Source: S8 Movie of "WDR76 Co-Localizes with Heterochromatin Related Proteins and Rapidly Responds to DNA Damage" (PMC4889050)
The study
The authors look for the protein partners of WDR76, a poorly characterised human protein, by affinity purification, and use live imaging with laser-induced DNA damage to follow WDR76 and selected partners in the nucleus of cultured human HEK293 cells.

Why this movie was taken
It is one of three films pairing WDR76 with a heterochromatin protein (human HP1 homologue), here CBX5. HEK293FRT cells stably express Halo-WDR76 (red, TMRDirect ligand) and transiently express CLIP-CBX5 (green, CLIP-Cell 505 ligand). Cells were also given Hoechst dye, which sensitises DNA to the laser; it is not displayed. A 405-nm laser was aimed at a stripe of 1 x 9 µm centred in the nucleus for about 5 s. Three panels, left to right: Wdr76, Cbx5, merge. Spinning disk microscope, 40x objective; about one image per second, with the printed clock running from 0.0 to 49.0 s. The exact frame of irradiation is not stated. Scale bar 5 µm.

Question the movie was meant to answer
How are WDR76 and CBX5 distributed in the nucleus, and does the distribution of either protein change after laser microirradiation, where and when?

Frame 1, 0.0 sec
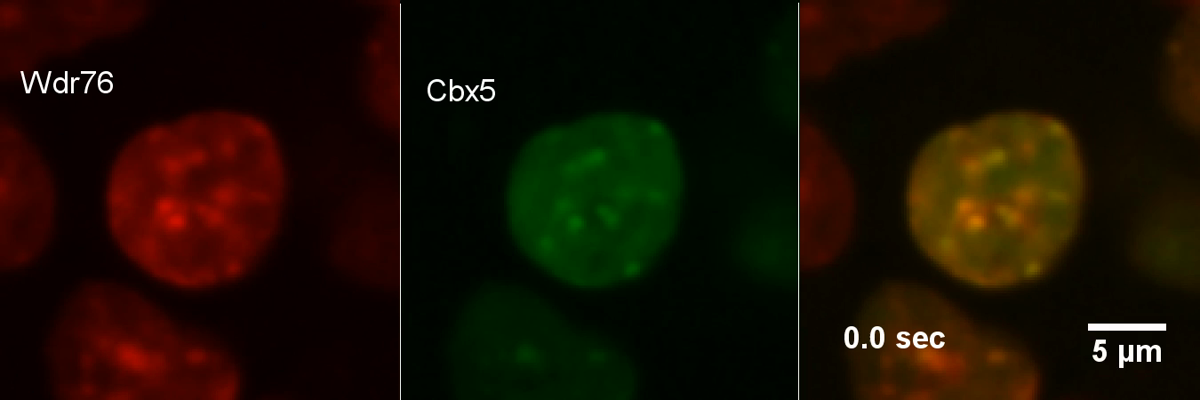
The nucleus of this living HEK293 cell is at rest, with WDR76 and CBX5 spread through its chromatin and no stripe of either protein to suggest a damage response yet. CBX5 (HP1α) is known to bind methylated histone H3 lysine 9 through its chromodomain and to dimerise through its chromoshadow domain, helping to compact heterochromatin; most of it exchanges within seconds, so a freely moving pool can be redirected quickly. Here it forms a nucleoplasmic haze plus small foci, some inside the nucleus and some against the envelope, where heterochromatin commonly lies. WDR76 is a WD40-repeat protein, probably a β-propeller docking platform, and its yeast relative Cmr1 binds UV-damaged DNA. It too fills the nucleus, with stronger interior patches and a modest peripheral enrichment. Several foci hold both proteins, but their proportions differ, so the overlap is partial: WDR76 probably occupies some heterochromatin as well as other sites, and overlap at this resolution does not prove binding. Neighbouring nuclei also contain WDR76, as expected of a stable line, while CBX5 varies with transient transfection.

The laser will damage Hoechst-sensitised DNA along a central stripe, testing whether either protein leaves its resting sites to gather there, and how fast.

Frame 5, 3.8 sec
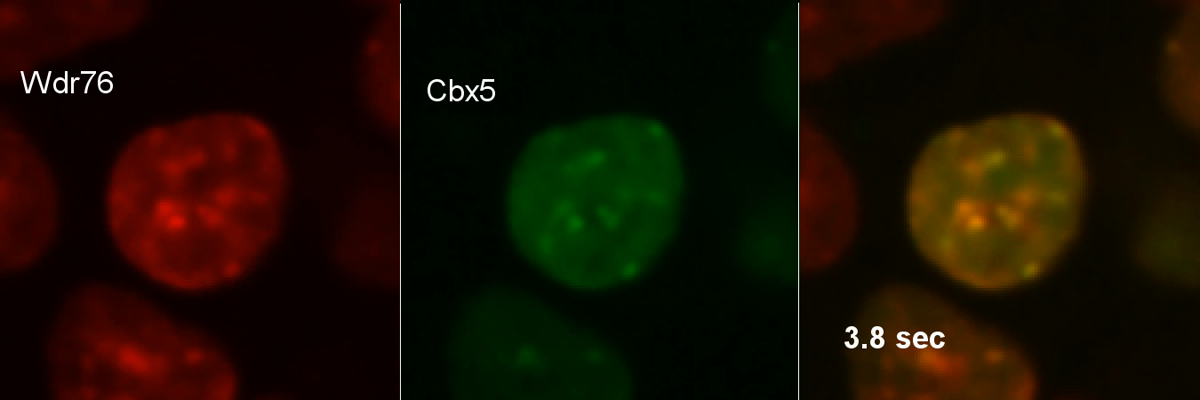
The nucleus holds its resting organisation over these four seconds: WDR76 and CBX5 keep the same foci inside the nucleus and against the envelope, and neither gathers in, or clears from, a central stripe. If CBX5 exchanges here within seconds, as HP1 proteins do in other cells, the lasting foci are not fixed clumps of protein. Molecules would be leaving and being replaced at equal rates, while the chromatin that binds them, probably methylated H3K9 for CBX5, barely moves. The WDR76 patches are just as steady, so their sites also persist on this timescale, although a constant pattern cannot tell us how fast WDR76 itself turns over.

The foci still differ in their proportions of the two proteins, which supports partly separate binding sites. Either the laser has not yet fired or any response is still too small to see, so this serves as a provisional baseline for judging a later change.

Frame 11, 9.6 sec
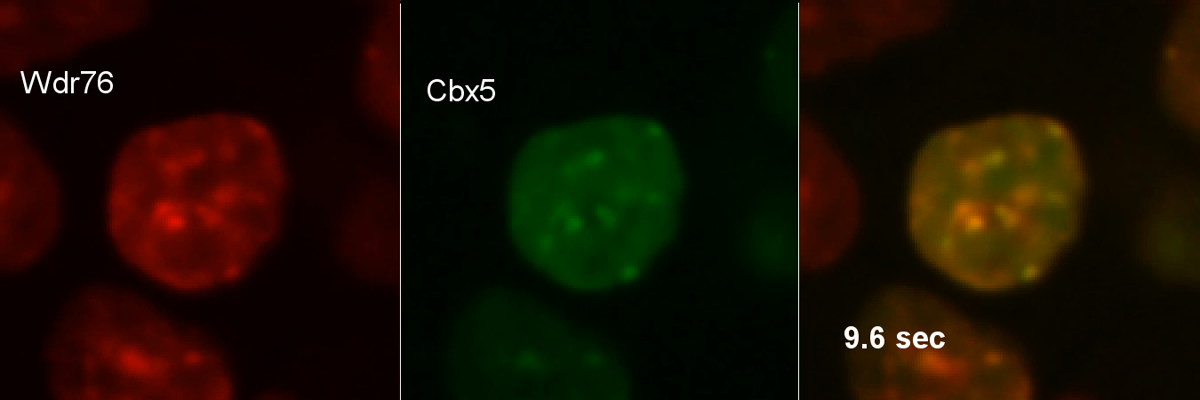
The nucleus still shows no damage response at 9.6 s: neither WDR76 nor CBX5 has gathered in, or cleared from, a central stripe, and both keep the same foci. Either the laser has not yet fired, or neither protein has responded enough to be seen. Mean nuclear WDR76 and CBX5 signals have stayed within about 2% since the start, so routine imaging bleaches little, and a later local drop would need another cause.

The lasting pattern fits chromatin held in place by its own packing and by attachment to nuclear structures. The CBX5 foci at the envelope are probably heterochromatin at the lamina. Inside, foci of WDR76 and CBX5 sit at the edge of a rounded region poorer in both proteins. This region is possibly a nucleolus, which heterochromatin often borders in human cells, but no nucleolar marker confirms it. WDR76 dominates some of these interior foci, while CBX5 is relatively stronger at some peripheral ones, so the two proteins still appear to share only part of their sites.

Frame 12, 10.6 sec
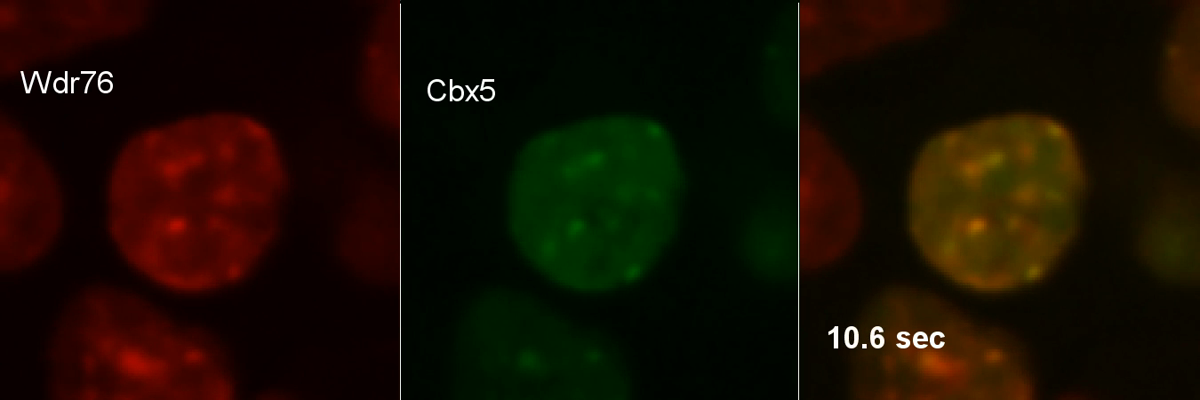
The nucleus now shows its first abrupt, local change: WDR76 and CBX5 both drop across the middle of the nucleus in one second, while foci above and below this zone and the lower rim largely persist. Along the centre of the zone WDR76 loses about 38% and CBX5 about 27%, and both losses shrink with distance from it. The central pair of foci loses one lobe and the focus beside it fades, in both proteins.

This probably marks the laser pulse. The simplest cause is bleaching of both fluorophores along the stripe, which would dim two different proteins in the same place without moving either; damage-induced release from chromatin is possible but cannot yet be separated from it. Neighbouring nuclei keep nearly their full signal, so the loss is confined to the targeted nucleus. Their fine pattern shifts slightly at the same moment, so a small focus shift or an unrecorded pause during the roughly 5 s irradiation could contribute.

Neither protein has accumulated in a stripe. If bleaching is the cause, mobile unbleached molecules should refill the zone, and recruitment would have to exceed that refilling.

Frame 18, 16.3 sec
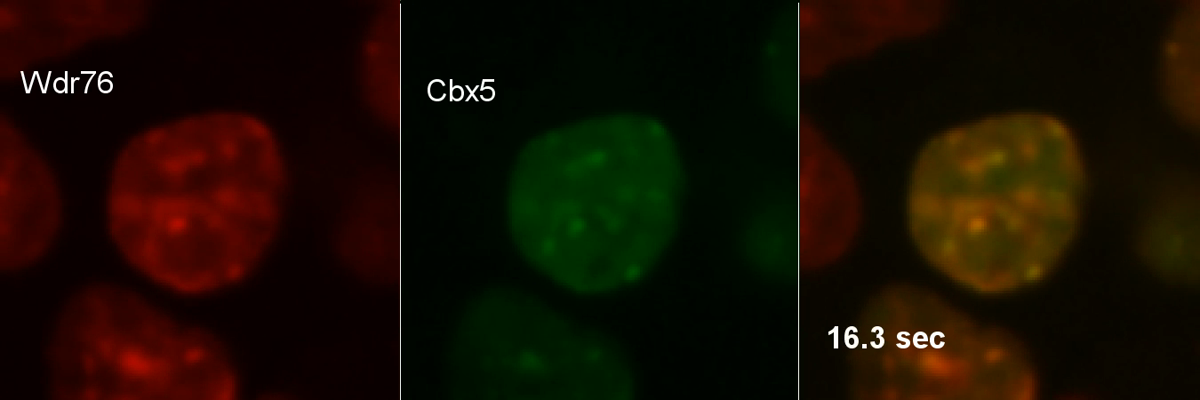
WDR76 is now gathering along a central stripe, the first clear positive damage response in this nucleus. After the drop at 10.6 s, a faint band emerges at about 13–14 s, strengthens second by second, and by 16.3 s spans the nucleus just above the bright central focus. The band now exceeds the nucleoplasm on either side, and toward both lateral edges it does so by more than before the drop, so it is net accumulation, more than refilling of a bleached zone. This supports the earlier reading that the drop marked the laser pulse.

Most WDR76 foci outside the stripe persist while the nucleoplasm beside it looks darker, so a mobile pool probably diffuses in and is captured at lesions. In other studies, PARP1 and Ku reach laser damage within seconds; WDR76 may bind such early factors, or altered chromatin directly, but this movie cannot distinguish these.

CBX5 refills the zone over the same seconds, which shows that much of it is mobile too. By 16.3 s its mid-nuclear level relative to the nucleoplasm is back to about the resting value (1.1 times), with only a faint band visible toward one lateral edge. Exchange of bleached for unbleached CBX5 would explain this much, so recruitment of CBX5 is not yet established.

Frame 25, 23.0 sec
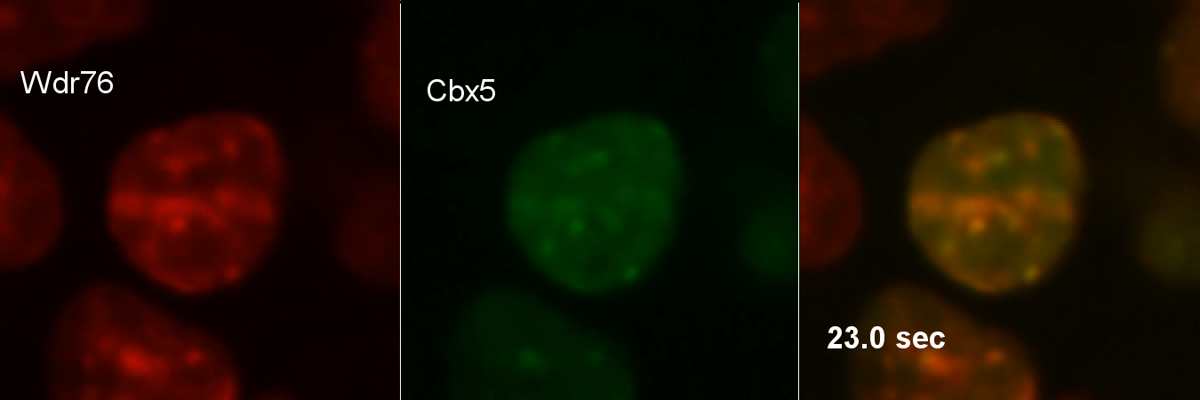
WDR76 keeps accumulating on the damaged chromatin, gradually and with no sudden step. By 23.0 s the stripe rivals the bright central focus beside it, which it did not at 16.3 s, and holds about 1.7 times the WDR76 of the surrounding nucleoplasm. It stays a narrow band with darker nucleoplasm just above it, so captured molecules are either held there or replaced faster than they escape.

The supply is probably the mobile pool, possibly topped up by WDR76 leaving its resting sites: the central and upper foci look somewhat weaker, although bleaching or a slight focus change could contribute. The stripe is uneven, strongest above the central focus and near one lateral edge, perhaps because chromatin density, and therefore the number of lesions or binding sites, varies along the laser path.

CBX5 now forms a weaker band of its own at the same place. Its mid-nuclear level has passed the resting value and reaches about 1.2 times the nucleoplasm, clearest above the central focus and toward the same lateral edge, so this is net gain beyond refilling. A nearby nucleus with ample WDR76 gives almost no CBX5 signal, so spill from the WDR76 channel can explain little of it. Both proteins therefore probably respond to the lesion, WDR76 much more strongly.

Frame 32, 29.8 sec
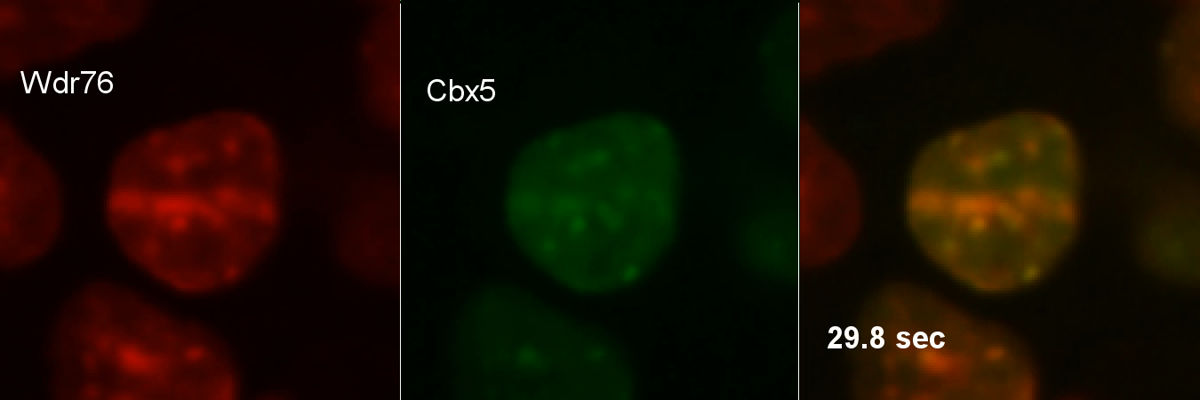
WDR76 is still loading onto the damaged chromatin, now by smaller increments. From 23.0 to 29.8 s the stripe brightens by about 12%, most clearly above the central focus and toward one lateral edge, and stands out more against the nucleoplasm, now about 1.9-fold. It does not visibly widen, so binding stays confined to the irradiated chromatin. The neighbouring nucleus keeps its foci and forms no stripe, as expected of a local response.

The gain has now lasted more than 15 s. A freely diffusing protein usually crosses a nucleus within seconds, so diffusion alone probably does not set this pace. WDR76 may be slowed by transient binding elsewhere, or its docking sites may still be forming as early repair factors and chromatin changes build up; the movie cannot separate these.

CBX5 keeps building its weaker band in the same interval, from about 1.2 to 1.3 times the nucleoplasm, while the CBX5 nucleoplasm on either side dims slightly. Most CBX5 foci remain. The two proteins rise together although by different amounts, which fits capture by the same lesion, either through a shared docking site or independently. Unequal enrichment shows only that not all CBX5 travels with WDR76.

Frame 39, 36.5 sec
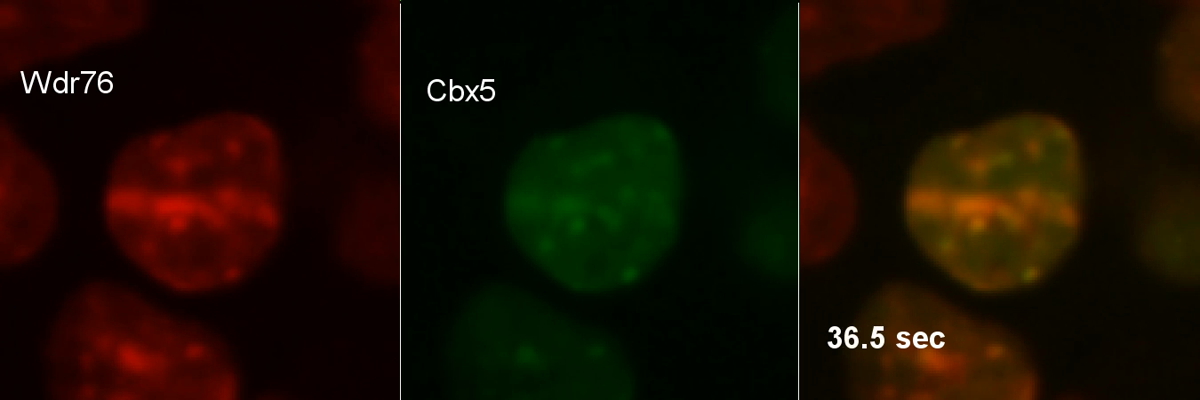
WDR76 loading onto the damaged chromatin is slowing. From 29.8 to 36.5 s the stripe gains only about 5%, mainly above the central focus, far less than during its first ten seconds. It stays narrow and continuous, and the resting WDR76 foci outside it persist.

This slowing would mean that arrival and departure are coming close to balance, because docking sites are filling or the free WDR76 pool is running down. The nucleoplasm beside the stripe has dimmed by more than a tenth since the pulse while the neighbouring nucleus has hardly changed, which favours some depletion of that pool. A steadier stripe does not show that its molecules are locked in place; they may still exchange, and only photobleaching within the stripe would test that.

CBX5 slows in step: its weaker band edges up to about 1.34 times the nucleoplasm. Most of its interior and envelope foci persist, though some outside the band, such as the elongated upper one, are fainter than before. In other studies HP1 proteins can be released from or recruited to damage, sometimes over minutes; here local gain without wholesale dispersal of heterochromatin is what shows.

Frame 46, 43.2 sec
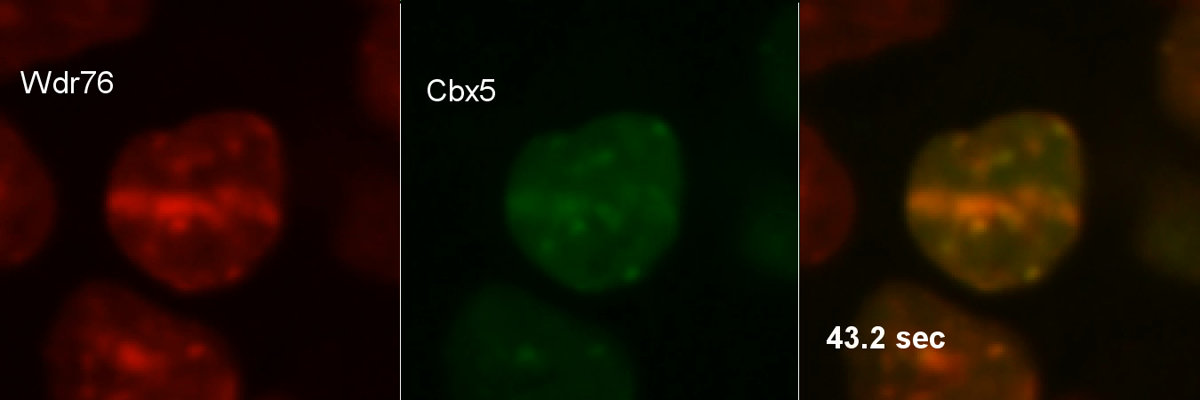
WDR76 on the damaged chromatin is close to its final level but still creeping up: from 36.5 to 43.2 s the stripe gains about 5%, small but steady beyond frame-to-frame flicker, and keeps its width and uneven pattern. About half a minute after the probable laser pulse, arrival therefore still slightly exceeds departure. The stripe shows no net loss, so the lesions, or the factors and altered chromatin that hold WDR76, probably persist. That fits repair that is still under way, although WDR76's role in it is not tested here.

CBX5 follows the same slow course. Its band, clearest above the central focus and where the WDR76 stripe meets one lateral edge, rises to about 1.4 times the nucleoplasm. In absolute signal the gain is slight; much of the rising contrast comes from the CBX5 nucleoplasm fading outside the band, by bleaching, by redistribution, or both. The CBX5 response remains weaker than that of WDR76, and several heterochromatin foci remain recognisable beside the stripe.

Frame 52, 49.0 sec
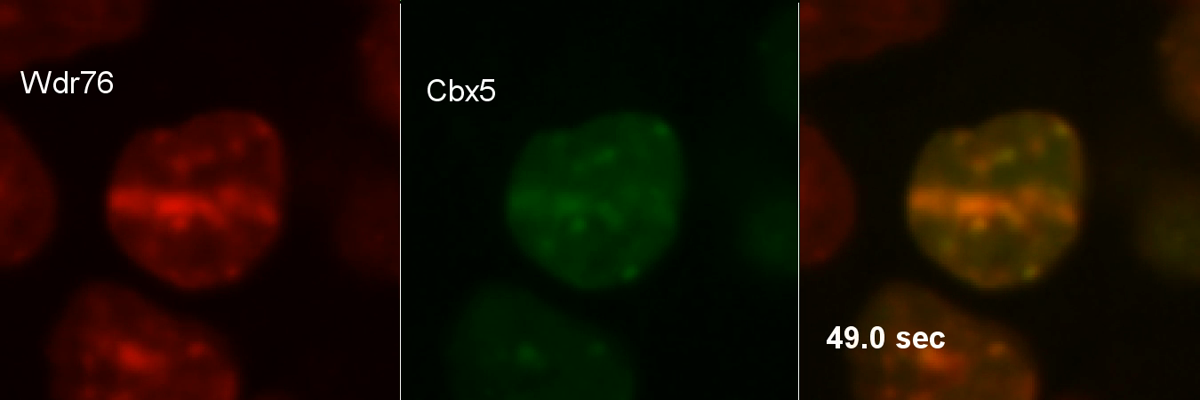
WDR76 stays on the damaged chromatin to the end of the movie, nearly 40 s after the probable laser pulse. From 43.2 to 49.0 s the stripe gains only 2–3% and neither widens nor disperses, so capture and release are nearly balanced and the sites that hold WDR76 have not been cleared. WDR76 outside the stripe is about 15% dimmer than just after the pulse, but the nucleus as a whole has not lost signal and its neighbour has hardly faded, so the protein has probably moved into the stripe rather than bleached.

CBX5 also ends with a band level with the WDR76 stripe, about 1.45 times its nucleoplasm against 1.1 at rest, and no plateau is evident yet. Signal spill is an unlikely cause, because an adjacent nucleus with clear WDR76 shows almost no CBX5 signal. Several CBX5 foci persist, but the central focus struck by the pulse has only partly recovered.

Overall, WDR76 gathers at damage within seconds and stays, and CBX5 joins it on a similar time course but to a lesser degree. The two proteins share some resting chromatin and the damaged stripe; whether they arrive as a complex or separately cannot be told from this film.

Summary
At rest, WDR76 and CBX5 share a nucleoplasmic pool and some interior and envelope foci, but in differing proportions. Both patterns hold from 0.0 to 9.6 s. At 10.6 s both drop abruptly across mid-nucleus (WDR76 by about 38% and CBX5 by about 27% at the centre), which probably marks the laser pulse and bleaching along its path. A WDR76 band emerges at about 13–14 s, is clear by 16.3 s, strengthens through 23.0 and 29.8 s, slows by 36.5 s and still creeps up to 49.0 s, when it holds about 2.3 times the WDR76 of the nucleoplasm. CBX5 first refills the zone (about 16 s), then forms a weaker band at the same place, clear by 23.0 s and about 1.45 times its nucleoplasm at the end.

WDR76 is probably captured from its mobile pool by lesions, early repair factors or altered chromatin: the nucleoplasm outside the stripe loses about 15% of its WDR76 while the neighbouring nucleus barely changes. The band stays narrow, and the neighbour forms none, so the response follows local damage. CBX5 keeps several foci, though some fade. Both proteins reach about half of their final contrast some 10 s after the drop, but WDR76 is enriched more. A shared docking site, partial co-recruitment or independent capture would all fit.

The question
Before damage, both proteins fill the nucleus and partly overlap at foci (0.0 and 9.6 s). WDR76 then gathers in a central stripe, visible from about 13–14 s, prominent at 23.0 s and near its final level from 36.5 to 49.0 s.

CBX5 changes too: it dips with the pulse, regains its resting contrast by about 16 s and then exceeds it in the same stripe (23.0 to 49.0 s). Signal spill is unlikely, since an adjacent WDR76-positive nucleus gives almost no CBX5 signal. The companion films show a similar modest gain of CBX1 and CBX3 in the WDR76 stripe. Part of the CBX5 contrast comes from fading outside the band, so the size of its recruitment is less certain than its presence. Because the pulse is not marked, the delay is approximate. One nucleus, without an unsensitised control, cannot show how general this is or prove that the proteins interact.

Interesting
1. WDR76 binds unevenly along the stripe, most strongly above the central focus and toward one lateral edge, and CBX5 gains are clearest in the same places. Binding may follow chromatin density or lesion number. The unevenness is clear, its cause uncertain. Testing: normalise both proteins to Hoechst or a histone tag and stain for γH2AX.

2. A CBX5 focus in the laser path loses about a third of its signal at the pulse and recovers only about half of that loss by 49.0 s. Bleaching followed by slow exchange at heterochromatin is the simplest reading; local release is possible, and the growing band may supply part of the recovery, so confidence is low. Testing: omit Hoechst in controls, photobleach CBX5 alone, and record z-stacks with a histone reference.

3. WDR76 gains signal for nearly 40 s, ever more slowly, without visible loss. This is slower than free diffusion across a nucleus usually is, so docking sites may form gradually or resting chromatin may release WDR76 slowly. CBX5 follows nearly the same curve, so one process may set both rates. The time course is fairly secure, the mechanism a guess. Testing: photobleach each protein inside the stripe, inhibit PARP, deplete one protein and follow the other, and film longer to see whether either leaves as repair proceeds.

